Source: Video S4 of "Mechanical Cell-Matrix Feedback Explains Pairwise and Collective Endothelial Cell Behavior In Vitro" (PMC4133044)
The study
The authors build a computer model of endothelial cells that pull on an elastic extracellular matrix and respond to the strains in it. They compare simulated single cells, cell pairs and cell groups with cultured cells.

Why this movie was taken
It is the live-cell culture to set beside the simulations of many cells. Bovine aortic endothelial cells were seeded at about 1,375 cells per mm² on a 2.5 kPa polyacrylamide gel carrying RGD adhesion peptide (5 µg/ml), and kept for three days before imaging. No drug treatment or fluorescent marker is described; the image is a single greyscale transmitted-light view, apparently phase contrast. The caption gives one image every 30 min over 8 h; the methods say 24 h of imaging, and the file holds more distinct frames than 8 h would need, so the exact timing is unsure. No clock or scale bar is visible in the frames supplied; the image size is said to match a figure panel with a 50 µm bar.

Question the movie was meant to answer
How do endothelial cells on a compliant gel move, change shape and arrange themselves relative to one another over several hours?

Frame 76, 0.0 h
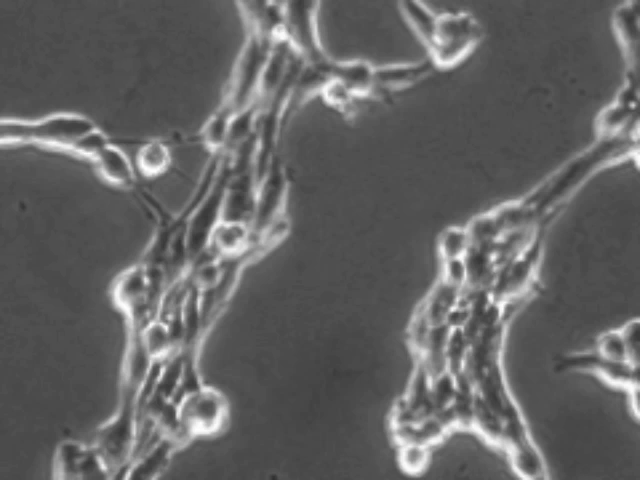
These are bovine aortic endothelial cells, which normally line an artery as a flat sheet. Here they sit on a soft gel they can deform: integrins grip the RGD peptide, actomyosin pulls on those adhesions, and cadherin junctions hold neighbours together. In other work on polyacrylamide, endothelial cells shift from monolayer to network as the gel softens (PMC6327038), and traction passed through the gel altered neighbours only within about 50 µm (PMC2711623). The movie asks whether cells behaving this way rearrange, and how.

After three days the cells have already gathered into a network instead of a monolayer. Multicellular cords, several cells wide, run between bare stretches of gel. Most cells in the left cord are stretched along its axis, as expected if tension and contact guide their shape; the right cord is more tightly packed. Thinner bridges join cords to their neighbours. The upper branch of the left cord already meets a neighbouring strand, closing a loop. Lower down, fine processes span the gap to the left-hand branch, enclosing a small patch of open gel; they could be new contacts or the stretched remains of old ones. The smooth, inward-curving cord edges suggest tension, though phase contrast cannot measure force. A few rounded, bright-haloed cells are weakly spread; they may be dividing, detaching or dying, which a single frame cannot settle.

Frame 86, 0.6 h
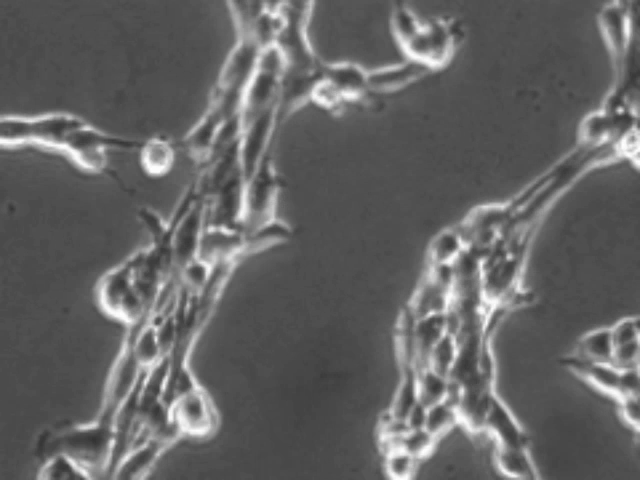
The network is remodelling its contacts while the cords hold their course. The left-hand branch has lost its lower bridge to the cord: the cell at its tip has drawn back, leaving a thin trailing thread, and a short stump remains on the cord, so the patch of gel is no longer enclosed. That lower process therefore behaved as a contact under strain. Its adhesion or junction probably gave way as the cell contracted, although active retraction without rupture would look similar. The upper process persists and is now thicker, perhaps because a cell is advancing along it.

Cells at cord margins also probe the gel. One at the lower left has spread a broad lamella, probably driven by actin polymerisation, and the right-hand cord extends a small side protrusion. The far-right cluster has instead shortened its leading process. Inside the left cord, a rounded cell is no longer distinguishable; it may have respread. All this appears as one imaging step, so the order of events is unknown.

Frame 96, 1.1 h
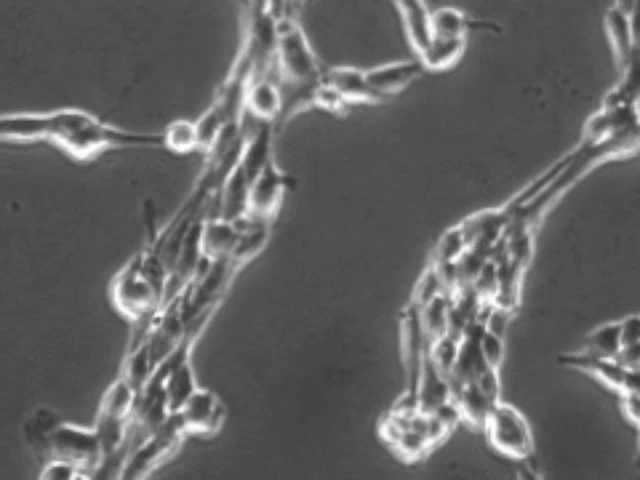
The cells are pulling in several loose margins and keeping the contacts that hold. On the left-hand branch, the thread left by the broken bridge is gone and the tip cells have gathered into a compact bulge, so that side was resorbed. On the cord, the stump of the same bridge persists as a slender spike. The surviving process is now straight, and the rounded cell beside it sits against the main cord. This fits tension along the process, but the cell may have crawled or been carried there, so my earlier idea of a cell advancing along it remains unproven.

Each main cord has withdrawn a side protrusion on its right-hand edge, probably as actomyosin contraction outpaced adhesion there. At the right cord's fork, one leg has drawn into a rounded cluster and a cell in the other has become plumper. Probing continues elsewhere: the lower-left lamella reaches farther out, and a rounded cell at the joint between the upper branch and its neighbouring strand sends a thin process over bare gel while that joint holds. A bright, rounded cell has appeared in the left cord; division, death or loosened adhesion could explain it.

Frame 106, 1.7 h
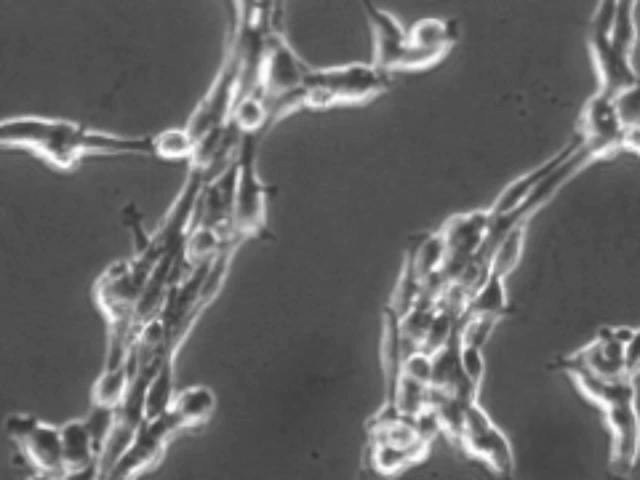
The cells are reshaping and probing while the cords hold, and most extensions are short-lived. The rounded cell at the joint between the upper branch and its neighbouring strand has withdrawn most of the thin process it sent over bare gel, leaving a stub. The branch's own cells have aligned into a straighter, smoother cable that still meets the strand at its end. The far-right cluster's process is again shorter, its tip now forked; the cell body may be moving up behind it.

Rounding proves reversible: the plump cell at the right cord's fork has lengthened along its leg, and the rounded cell on the left cord's outer margin looks flatter, so both probably re-formed adhesions. The round cell within that cord persists without visible division. On the left bridge, the rounded cell has become oval along the process, consistent with tension but also with spreading along it.

Cord margins still carry short spikes, probably actin-driven. The remnant of the broken left bridge is one of them, so an extension can last without reaching a partner. The lower-left lamella has narrowed to a knob. The cords' shared displacement is mostly field drift, not migration.

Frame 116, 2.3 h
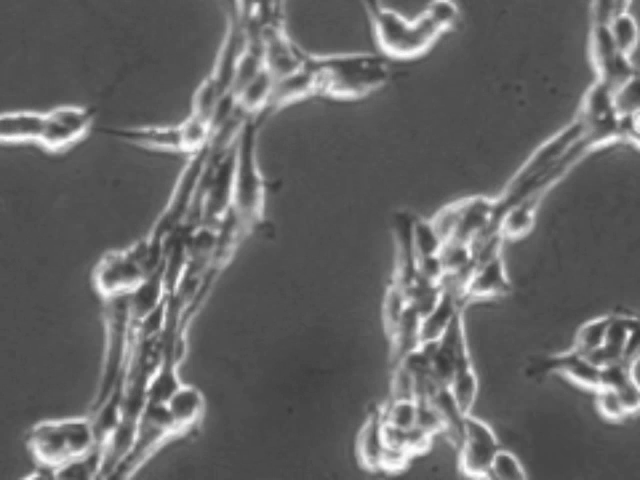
The cells are thinning two side contacts while both cords persist. At the left bridge, the rounded cell against the cord has become a spindle pointing at the branch, whose end cells have gathered into a bulge. The process now tapers away from the cord, so it probably belongs at least partly to this cell; I had treated it as the branch's. Only a narrow gap separates the two, so the contact has broken or thinned beyond what phase contrast resolves. At the upper branch, the strand's end has rounded into a smooth curve and now meets the branch only at one corner.

The far-right cluster's process has lengthened and kept its forked tip, reversing its earlier shortening, while its trailing leg has drawn into rounded cells. Protrusion at one end and contraction at the other would suit polarised movement.

The right cord has narrowed to a waist beneath its triangular margin cell, with a taut-looking cell lining the edge. One margin cell above has rounded, while broad processes extend from the opposite shoulder. Two rounded cells now lie along one fork leg; division or rearrangement could explain them. The left cord has resorbed its outer spike, the remnant of the broken bridge.

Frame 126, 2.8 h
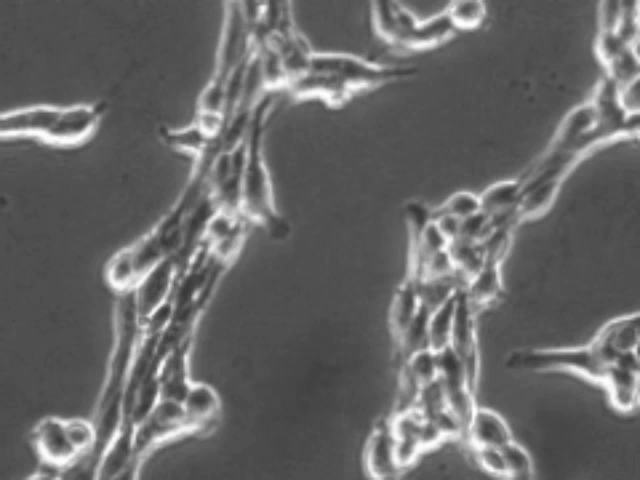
The cells are folding marginal neighbours into the cords while dropping a contact that failed. At the left bridge, the spindle cell has pulled its long process back to a short, blunt-tipped stub, and the branch's end cells have smoothed into one elongated outline. The gap is now wide, so that contact is lost. The retreat toward the cord also supports the process having belonged to the spindle cell. The upper branch and its neighbouring strand have nearly parted too: the branch's end cell tapers to a point past the strand, and only a short, thin process still lies between them.

On the right cord, the round cell beside the upper arm now appears stretched along it, and the triangular margin cell has narrowed, leaving a straighter edge below. The left cord's outer rounded cell has become a teardrop lying along the cord. Adhesion to neighbours and shared tension would both favour such alignment.

Exploration continues: the far-right cluster has extended its process into a long, straight projection toward the right cord without touching it. On the left cord's edge facing the right cord, a margin cell has pushed its small foot out into a broader one. Gel strain could guide these extensions, but chemical cues or chance remain possible.

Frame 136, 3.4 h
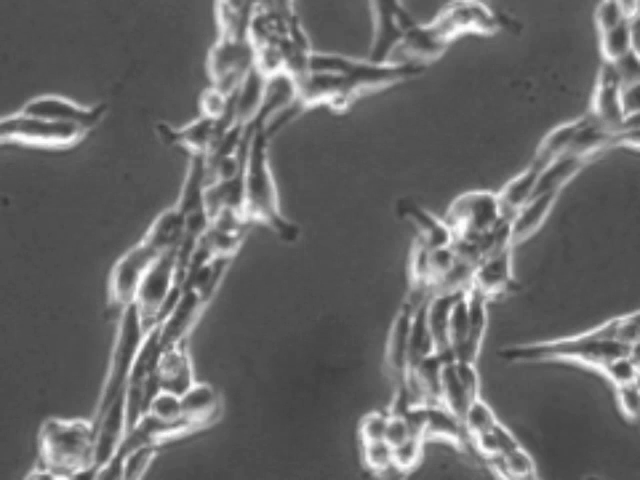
The cells are renewing an old contact that had almost parted. The strand beside the upper branch, joined to it at the start and by only a thin process one step ago, has spread its near cells back down onto the branch's pointed end cell. Because the partners were never far apart, this needs no long-range guidance; ordinary respreading is enough, and phase contrast cannot show whether a cadherin junction has formed. The strand's rounded end cell has also flattened and sent a process over open gel toward the right cord.

The left cord's foot facing the right cord has moved slightly farther out and kept its blunt tip. The right cord's opposite shoulder also projects over the gel, but in a different direction.

The far-right cluster still falls short of the right cord. Its projection has advanced less than before, but its body has drawn out into a cone behind the tip, as if the tip is anchored and the cells behind are moving or being pulled toward it.

At the left branch's end, two cells now lie side by side, one with a pointed process toward the cord. One leg of the right cord's fork has gathered into a compact group of small rounded cells; division or rearrangement could explain this.

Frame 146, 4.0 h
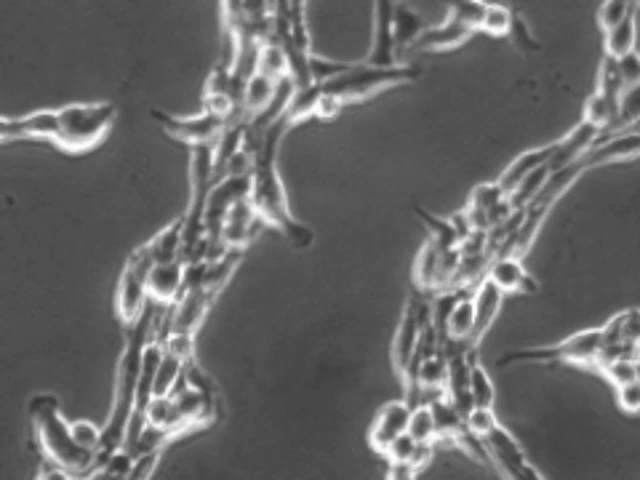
The cells are reaching again across the left gap, so losing that bridge has not ended the exploration there. The cord's spindle cell has re-extended a slender process toward the branch, whose two end cells now appear as a plump, pointed leader on a thinner stalk. The two tips are closer but not touching. Strained gel between them could favour this mutual approach, though chemical cues or chance could too. Between the main cords, the left cord's blunt foot has again lengthened a little.

The far-right projection now looks less like an advance: its tip barely moves, close to the right cord, while the cone behind it has thinned and the cell bodies have drawn back. That weakens my earlier idea of cells moving toward an anchored tip, although the tip may still be adhering.

The upper contact persists through a narrow process, while a cell near the neighbouring strand's end is rounded. On the right cord, the large rounded shoulder cell is no longer distinct, probably flattened or rearranged, and the triangular margin cell has rounded up. At the lower left, the bulky margin cell has become a curved, blunt-ended extension beside a round cell.

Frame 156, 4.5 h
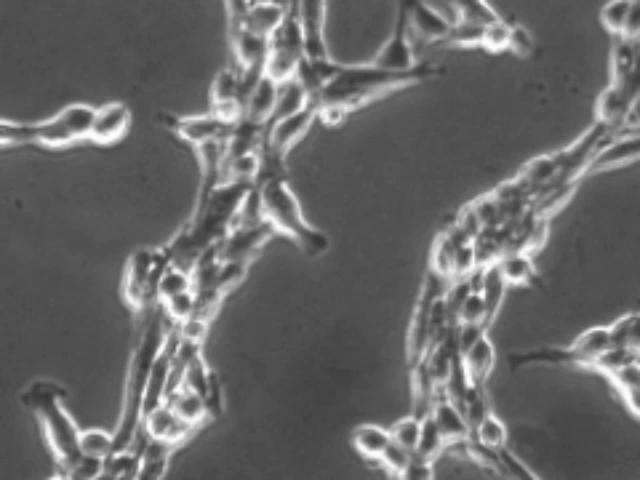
The cells hold the network's connections while its margins keep reshaping, and one cell may have divided. The large rounded cell in the left cord is replaced by two smaller rounded cells pressed together, as daughters would be after cytokinesis. No cleavage was captured, so a rounded neighbour moving in is also possible.

The upper contact has changed shape: its narrow process now ends in a broad, triangular foot on the branch's end cell. The strand's free process has meanwhile shortened to a blunt foot beside its rounded end cell.

Across the left gap, the branch leader has lost its point and rounded up. The spindle cell keeps its process, so probing is now one-sided and the gap remains open.

The left cord's foot toward the right cord has again moved outward and become a tapered arm with a blunt tip. The right cord has instead resorbed its shoulder spike, leaving a smoother, compact margin, so the reach across that gap is now one-sided as well. A cell from the fork group projects over bare gel, and the lower-left extension has lengthened and flared at its tip. The far-right projection still makes no advance.

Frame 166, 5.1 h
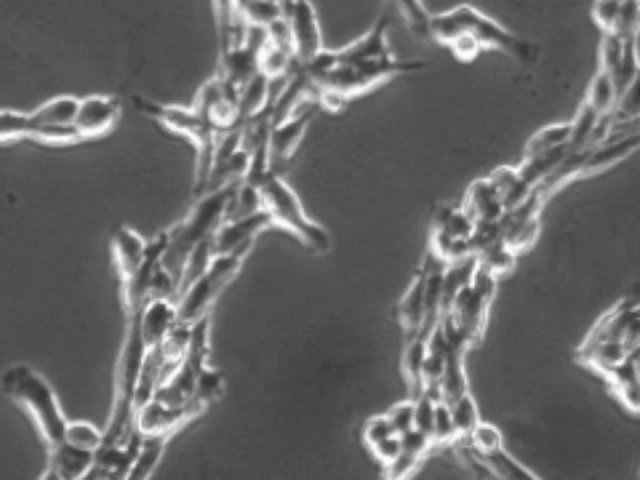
The cells are dropping one reach and extending others, so the cords again persist while their margins turn over. The far-right cluster has fully withdrawn its long projection and compacted into a blunt-cornered group. Its tip therefore never secured a lasting hold near the right cord; adhesion probably failed under contraction, though active retraction would look the same.

The left cord's arm toward the right cord has advanced about twice as far as in the preceding steps, and it has not retreated in any step since it appeared as a small foot. Such persistence looks more directed than the brief spikes elsewhere, though its cue is unknown. Across the left gap, the spindle cell has lengthened its process until only a narrow space remains; contact is still not visible.

The upper contact is failing: the triangular foot stays with the branch's end cell, but its neck has thinned to a peak that may no longer touch the strand. The strand's end cell has extended its process again toward the right cord.

In the left cord, the possible daughters are no longer a distinct round pair, perhaps because they respread. At the right cord's fork, the projecting cell has been replaced by a cluster of small cells, through division or regrouping.

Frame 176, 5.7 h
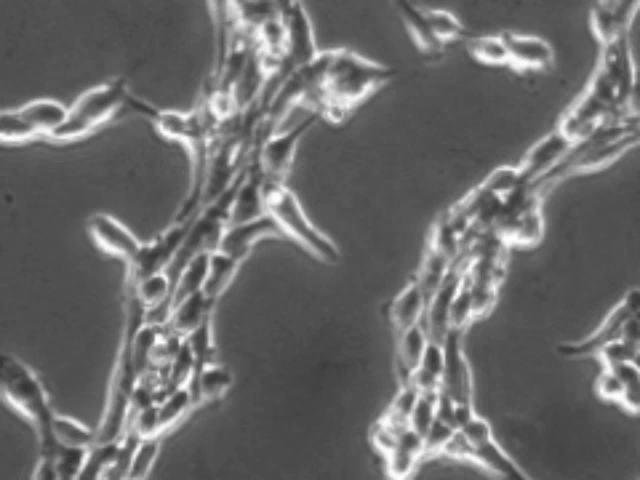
The cells have regained the left bridge and lost the upper contact, so side links remain reversible. Across the left gap, the branch's end cell has drawn into a point that meets the spindle cell's process in a straight line. That shape suggests tension through a new adhesion, although a cadherin junction cannot be seen. The earlier retraction did not end their interaction; strained gel may have guided the return, but repeated random probing could also succeed.

The upper branch has withdrawn its peak and gathered into a compact, single-pointed group, with bare gel now separating it from the strand. The strand's cells have contracted into plump bodies joined by a thin link. A spindle cell that lay against the branch's underside has moved down along the left cord's margin, probably leaving a thin trailing process attached above.

The left cord's arm toward the right cord has advanced again and narrowed at its tip. The right cord still bulges at its shoulder and carries only a small bump on the facing edge. The far-right cluster has re-extended a slender process toward that cord, again without contact. A left-margin cell has swung outward as a blunt club, and the lower-left extension now runs out of the field.

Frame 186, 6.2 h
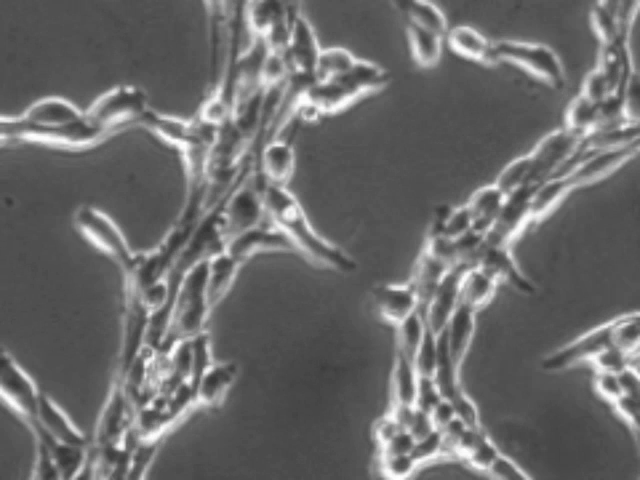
The cells are thickening the regained left bridge while new extensions leave both cords. The branch's end cells have moved up against the spindle cell, so the thin, tip-to-tip link is now a short, thicker connection with a smooth, continuous lower edge. This suggests that the new adhesion holds and that tension is drawing the cells into line, although active crawling along the link would look similar.

Between the main cords, the left cord's arm has made its largest advance yet and ends in a tapered tip, with a second margin cell lying along the underside of its base. Opposite, the right cord has only now put out a blunt foot. The remaining gap is about one rounded-cell width, so most of the distance was covered from the left. On its other side, the right cord has straightened its upper arm by absorbing the rounded shoulder bulge. From just below, a cell extends a slender process toward the far-right cluster, whose own projection has thickened into a long, straight cone. The two do not touch, and strained gel or chance could explain both.

The left-cord cell beneath the upper branch has rounded up, still tethered by a thread. The strand's end cell has elongated to within a short distance of the right cord, while its rear link has become very thin.

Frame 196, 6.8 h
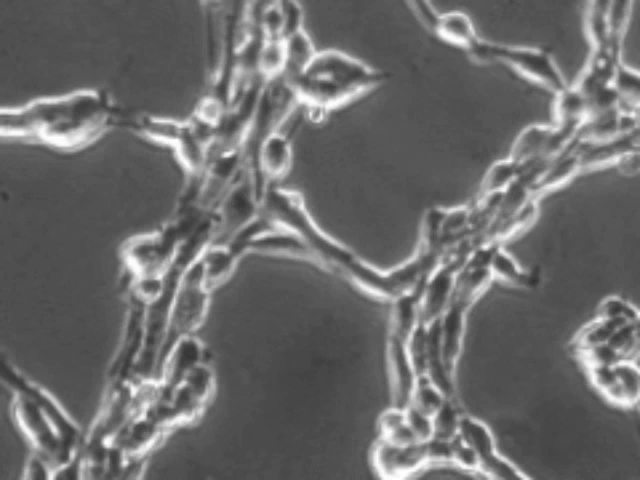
The cells have joined the two main cords. The left cord's long arm and the blunt foot opposite now form one continuous, gently curved bridge, with smooth concave edges where it meets each cord, suggesting tension across a new adhesion. The second margin cell has spread along the underside of its left half. The arm advanced without retreat for several hours before the right cord answered with a foot. That fits guidance across the gel, but so would one persistent cell meeting a chance protrusion. The strand's end cell, which has also been extending toward the right cord, now reaches its upper arm and forms a second link. Both appear within one imaging step, so their order is unknown.

Elsewhere contraction dominates. The far-right cluster has again withdrawn its cone into a compact, rounded group, and the left cord's outer club has been drawn back into a lump on its margin. At the left bridge, the branch cells have gathered into a bulb and the link has thinned to a strand; it holds, perhaps under strain.

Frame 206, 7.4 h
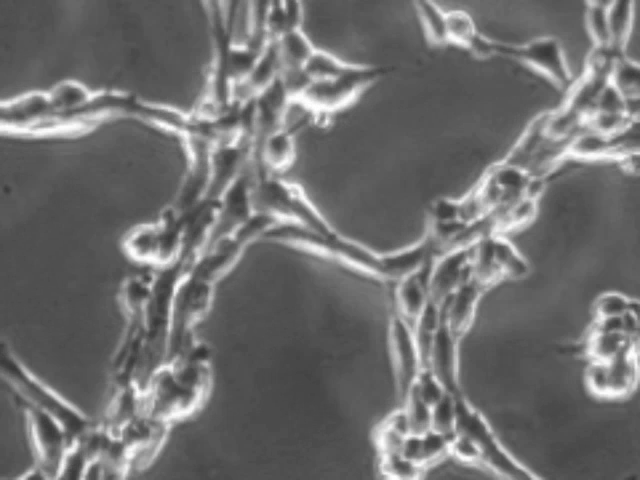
The cells have kept both new bridges and thickened the left one, so these contacts last at least one imaging step. On the left branch, the bulb has drawn out along the link into a smooth cable that now runs into the cord, leaving rounded cells on its flank. The thinning I read as strain was therefore not the start of failure; a cell probably spread or crawled along the existing link, which gives both adhesion and a track.

The bridge between the main cords has straightened and is changing hands at its left root. The second margin cell now runs along its lower side as the main strand, while the cell whose arm first crossed the gap, recognisable by a bright inclusion, tapers to a point partway along. The first crossing may thus have served as a track for the follower. The strand's end cell has spread into a triangle but still holds the right cord.

Unsupported extensions fare worse: the right cord's outward process has shortened into a broad foot, and the far-right cluster, still compact, shows only a short new spike. At the right cord's fork, one leg has gathered into a tight group while the other has straightened.

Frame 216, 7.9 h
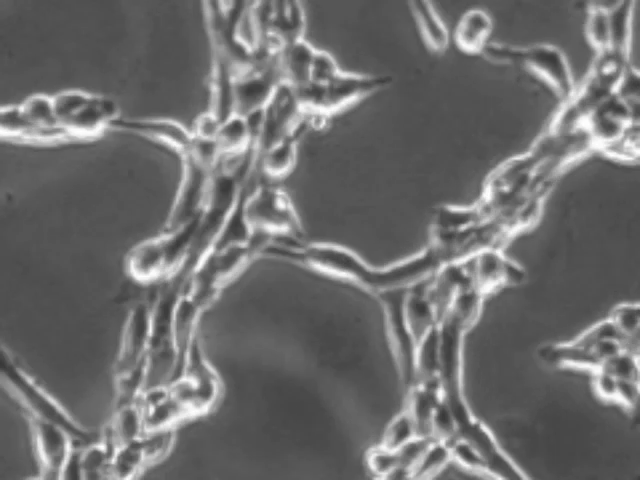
The cells are keeping their bridges but changing how each is held, so these contacts are durable without being static. On the left branch, the cells have gathered into a blunt row of plump bodies, and only a slender process from the cord still reaches them. The thicker link was therefore temporary: cells can move onto and off it without breaking it.

The bridge between the main cords survives the retreat of the cell that built it. That cell, still marked by its bright inclusion, has drawn back into a compact, square-shaped body at the left root, while the follower, now spindle-shaped, spans the gap from a thinner root and probably carries more of the tension.

The strand has parted instead. Its round cell has separated from the elongated cell behind it, while the cell gripping the right cord has lengthened and holds on. Contraction toward that anchor may have pulled the weaker junction apart, although rounding alone could loosen it.

The far-right cluster has again pushed a cone toward the right cord without contact, and the fork's tight group has loosened into more elongated cells.

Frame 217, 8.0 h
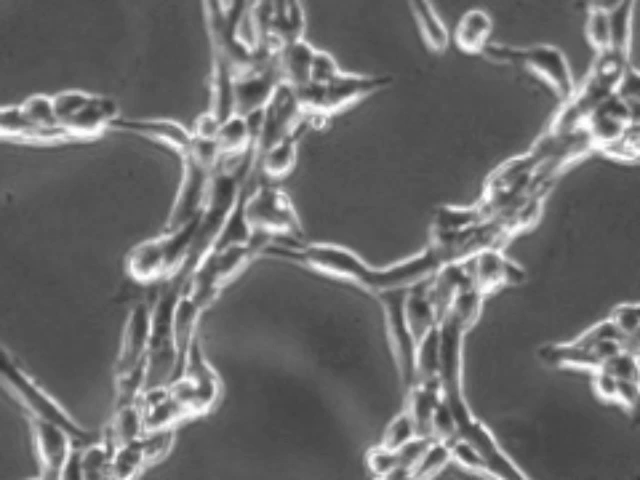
The cells show no change because this is the same exposure held on screen: every bridge, gap and free tip matches the 7.9 h view exactly. It therefore says nothing about whether movement has paused or the newer contacts have stabilised.

The network ends this movie still provisional. Its two thick cords lasted throughout, while links one or two cells wide formed, thinned and broke around them. Adhesion and mutual pulling among many neighbours would suit that contrast. The one bridge to join the main cords came from a single arm that advanced without retreat for hours, met a foot from the other side only at the end, and then passed to a following cell. Strain sensing through the gel could explain such persistence, but the far-right cluster's repeated reaches failed. Without force measurements or a stiffer gel for comparison, chemical cues, or persistent probing followed by chance adhesion, remain possible.

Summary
Endothelial cells grip the RGD-coated gel through integrins, pull with actomyosin and hold neighbours through junctions. Here thick cords persisted while their margins were continually remade. The left bridge lost its lower process by 0.6 h and its remaining contact by 2.3–2.8 h, re-formed at 5.7 h, then thickened and thinned through 7.9 h. The upper branch was joined to a neighbouring strand from 0.0 h; that contact narrowed to a thin process by 2.8 h, was renewed at 3.4 h and was lost by 5.7 h. The freed strand's end cell extended toward the right cord and reached it at 6.8 h, but the strand parted behind it by 7.9 h. Meanwhile a left-cord margin cell pushed out a foot at 1.7–2.3 h that grew into an arm without retreating, faster after 4.5 h. It met a late foot from the right cord by 6.8 h; a follower then took over the bridge as the first cell withdrew by 7.9 h. Many cells rounded and apparently respread; one may have divided by 4.5 h. Tension and adhesion would explain these changes, but neither was measured. The file holds 15 distinct exposures, each held on screen, so 8.0 h is identical to 7.9 h. At the caption's 30 min spacing they would span about 7 h, so the times here may be slightly long.

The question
The movie answers partly. It clearly describes behaviour: cells elongate along cords, probe bare gel, retract, round up and join neighbours, so the network persists while its thin links turn over. The 0.0, 2.8 and 6.2 h frames show the left bridge present, lost and regained. The 2.8, 4.5, 6.2 and 6.8 h frames show the left-cord arm growing steadily, then joining the right cord. The movie does not show the cause. Steady growth toward another cord fits guidance by gel strain, which other work on polyacrylamide reported only within about 50 µm (PMC2711623). Yet the far-right cluster repeatedly failed to connect. Chemical cues, or persistent movement with a chance meeting, remain possible, with no force map, stiffness comparison or view of initial network formation.

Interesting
1. The bridge between the main cords was begun by one cell and kept by another. A bright inclusion lets the first cell be followed from 5.7 to 7.9 h, as a second cell spread along its underside and the first drew back. The handover is fairly clear; whether the first cell guided the second is a guess. Nuclear and cadherin markers, with laser cutting of the first cell before the second arrives, would test it.

2. The far-right cluster projected toward the right cord in repeated bouts (0.0, 2.3–4.5, 5.7–6.2 and 7.9 h), withdrawing between them without contact, while the left-cord arm never withdrew before contact. The cluster may have a stable leading side, perhaps set by the distant cord, but too little adhesion to hold. The repetition is clear, the cause is not. Comparing projection angles with chance, and on stiffer gels or under flow that disperses soluble cues, would separate explanations.

3. The left bridge re-formed near where it broke. Retained polarity, strained gel or adhesive residue could favour that site. The loss and return are clear; any site preference is a guess from one case. Tracking many broken bridges, with traction microscopy and local relaxation of the gel, would test it.

